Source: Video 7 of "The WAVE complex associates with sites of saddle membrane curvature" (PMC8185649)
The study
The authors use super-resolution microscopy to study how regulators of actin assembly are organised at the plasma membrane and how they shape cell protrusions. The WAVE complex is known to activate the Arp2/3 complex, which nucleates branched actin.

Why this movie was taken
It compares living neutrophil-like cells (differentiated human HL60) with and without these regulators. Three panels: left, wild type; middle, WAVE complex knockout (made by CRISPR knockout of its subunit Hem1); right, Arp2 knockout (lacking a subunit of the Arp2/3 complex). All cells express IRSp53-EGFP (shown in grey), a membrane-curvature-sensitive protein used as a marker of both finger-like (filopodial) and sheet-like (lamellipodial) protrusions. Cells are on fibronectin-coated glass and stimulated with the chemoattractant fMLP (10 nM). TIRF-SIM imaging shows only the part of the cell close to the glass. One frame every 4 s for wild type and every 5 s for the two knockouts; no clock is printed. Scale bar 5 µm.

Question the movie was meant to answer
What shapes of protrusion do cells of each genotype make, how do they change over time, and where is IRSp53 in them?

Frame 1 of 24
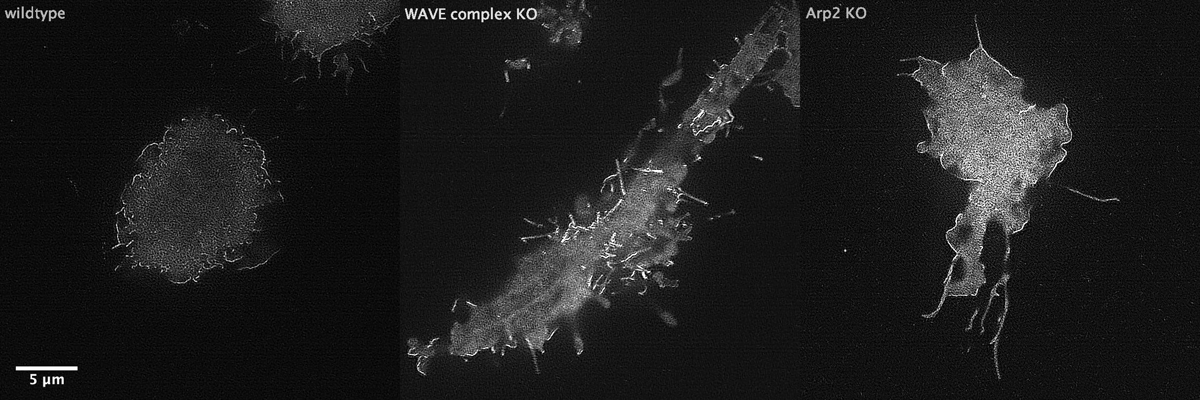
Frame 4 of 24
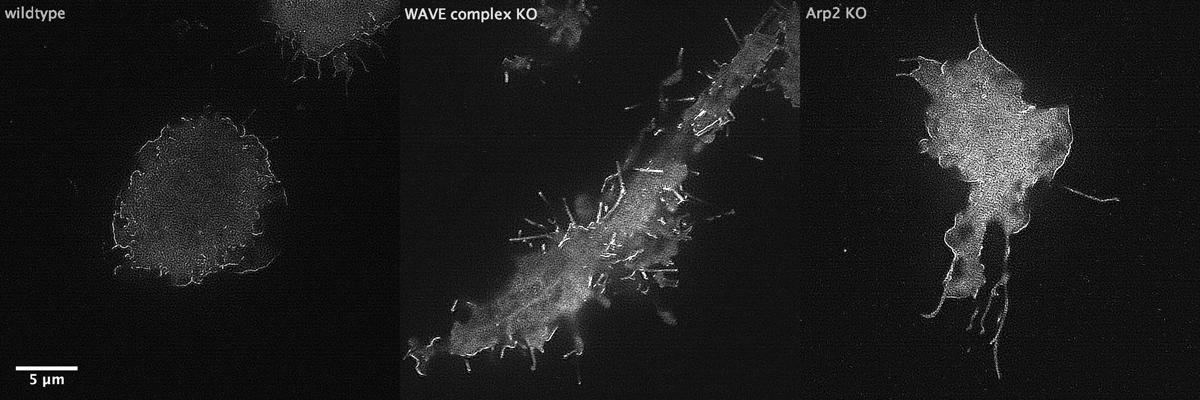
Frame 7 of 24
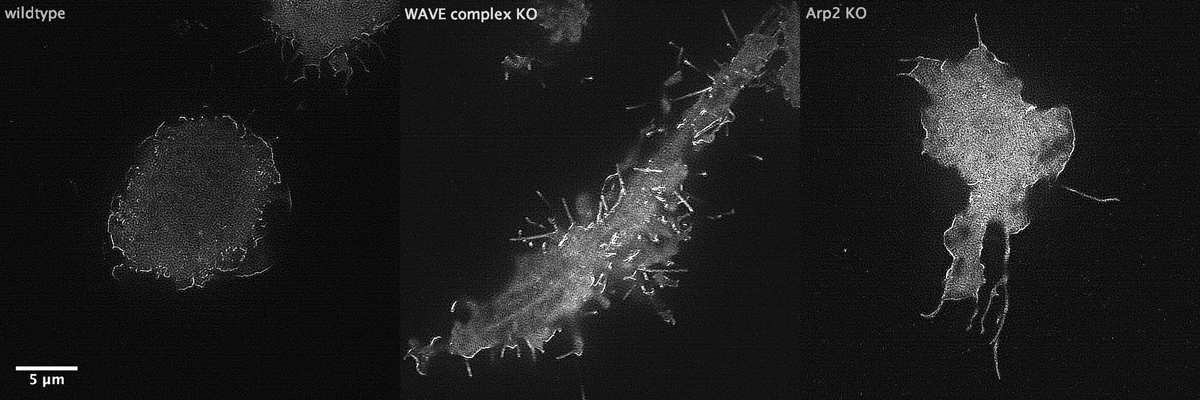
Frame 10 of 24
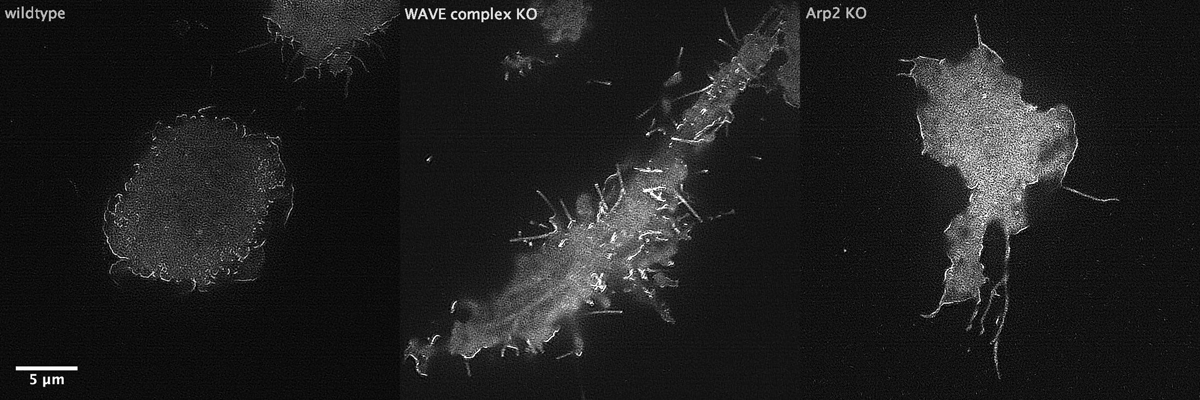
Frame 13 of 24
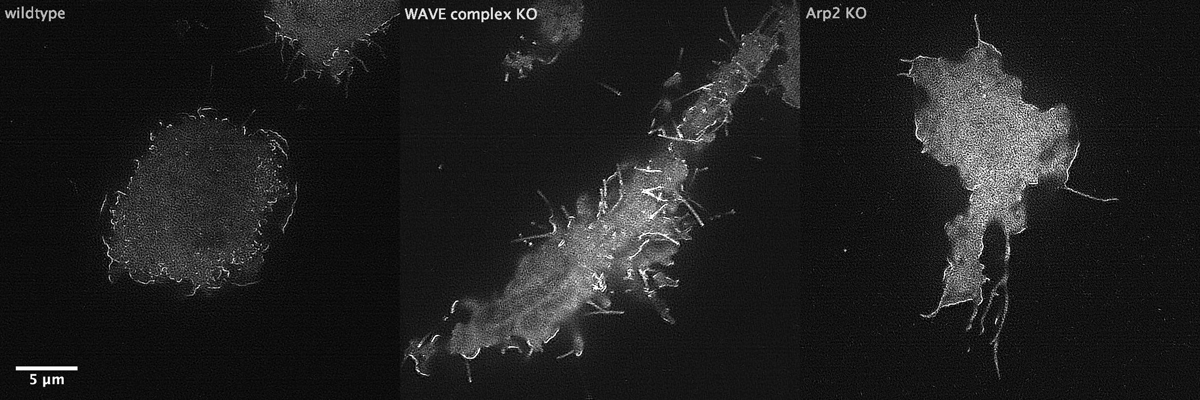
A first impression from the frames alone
Without Arp2, a sheet-like edge advances along static spikes and nearly engulfs them. Seen: the IRSp53-lined edge creeps outward (nearly 2 µm on one flank in 115 s) while the spikes at the corner stay put, so their free length shortens until the edge almost reaches the tips. Established: Arp2/3-branched actin is the usual engine of sheets. Inference: old spikes or fibres may act as anchors or rails, with linear actin, pressure or membrane zippering filling the space between them. This would be a slow, sheet-like mode of advance (about 0.02 µm/s) guided by existing protrusions.

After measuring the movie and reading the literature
Without Arp2, cell edge creeps past fixed spikes
In one immune-like cell lacking Arp2, a thin sheet of cell creeps outward at about 0.5 to 1.1 micrometres per minute and shortens four measured spikes from their bases while the tips stay nearly still; one edge without spikes moves at least as fast, so whether spikes help guide the sheet is untested.

What could not be tested comes first. This is one Arp2-null cell in one 115 s movie, with no label for actin or adhesions and no spike cutting. The motion can be judged; its cause cannot.

The motion is real. The panel does not drift. In 4 of 4 spikes measured along their axis, the free length shrinks from the base: 1.56 to 0.12, 1.31 to 0.41, 2.91 to 1.76 and 3.03 to 2.09 µm. Tips of three move ≤0.1 µm; the fourth, at right, moves about 0.15 µm inward. The arc between the two corner prongs is concave early and straightens as it advances at 0.61-0.74 µm/min; the flank below goes 1.7-1.8 µm at about 1 µm/min. Normalising brightness keeps the advance. Some edges do not advance or fade.

A slow sheet without normal Arp2 is what the source paper reports: Fig 7A shows this cell with the gained area in red, and Fig 7B about 0.8 µm/min over 11 cells.

Guidance by spikes is unresolved. Against it, the left flank has no free spike and still advances, at least as fast as the webs at raw thresholds, though this ranking depends on threshold after normalisation. So spikes are not required. For it, with all 7 spike bases marked, edge near a base moved more on average (0.37-0.54 against 0.20-0.32 µm) and displacement fell with distance (rho -0.20 to -0.29, rotation p 0.067, 0.000, 0.030); the near/far difference was not significant (p 0.09-0.17), and 1 of 7 bases hardly moved. Spikes could be helping, or could merely mark active places. I put general overrunning at 0.55 and local anchoring at about 0.22-0.25.

Repetition is partial. In one Arpc2-null macrophage, two trackable tail spikes are static, and the edge advanced late on one and not the other; one veil grew on a static spike and largely shrank. The Hem1 Arp2-null movie has no clear free spikes. Wild type and WAVE-null were compared only by eye; their area measure failed. A faint ARP2 band leaves residual complex possible.

The kind is known. Rac1-null fibroblasts push cytoplasm between filopodial struts, unaffected by sequestering Arp2/3, and normal lamellipodia advance along filopodia to their adhesions. What remains new is the measured case in one Arp2-null neutrophil-like cell.

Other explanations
(1) Spikes act as local anchors or rails. For: near-spike edge moves more on average; webs lead at the spikes and are concave early; sheet appears on both sides of the right spike; one veil on a static V8 spike. Against: spike-free flank advances as well; one long fibre base hardly advances; in V8 one static spike shows no junction advance. Spikes may also simply mark places that were already protrusive. Probability 0.25. (2) Membrane settling into the TIRF layer, or brightening. For: the right upper and top-right edges fade and mean signal rises. Against: a sharp bright line moves steadily and normalised rates persist. About 0.1. (3) Blebbing or pressure-driven advance: movement is steady and concave at the corner, but pressure was not tested; about 0.1 with residual Arp2/3 (a faint ARP2 band in the knockout lanes). (4) Spike retraction or drift as cause of shortening: not supported.

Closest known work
Nearest, opened (passages): PMC3817791. Rac1-null fibroblasts spread with filopodia that 'operated as struts for the protrusion of cytoplasm in between', unaffected by sequestering Arp2/3, with cytoplasm 'squeezing forward between filopodial struts'. Same: edge advance between spikes without branched-actin lamellipodia. Differs: fibroblasts, spreading, freshly protruding filopodia, no Rac. PMC4167701 (opened, passages): normal fibroblast lamellipodium advances along a filopodium to its integrin cluster and pauses at its distal end; Arp2/3 present. PMC7882613 (opened, passages): Arp3-depleted fibroblasts have more filopodia and small concave edges, FMNL2/3 dependent; no edge-along-spike kinetics in the passages read. PMC6805013 (opened, passages): Arp2-null HL60 lack the finger-like protrusions of WAVE-null cells; no such advance found. PMC8185649 (source, opened): same cell and advance, without the spike relation. Left as new: the measured shortening of nearly static spikes by a WAVE-dependent-type sheet in one Arp2-null neutrophil-like cell. Growth-cone veil and Arpc3-null fibroblast papers are recalled leads, not opened.

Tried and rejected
Drift and spike retraction as causes of shortening. Threshold choice and brightening: advance survives, ranking of edges does not fully. First contour test missed the prongs and gave rho -0.13, p 0.09; replaced by the 7-base test, which leans towards spikes. Wild type and WAVE-null area gain (69 and 72 µm2 with loss of 1.5 and 0.8) is not usable as a control: neighbour cells, thin sheets and brightening enter the masks. So absence in the other genotypes is seen only by eye and is untested. Upper-prong and several lower-prong tip values in a check, and V8 S2 tip values in a check, are tracking dropouts.

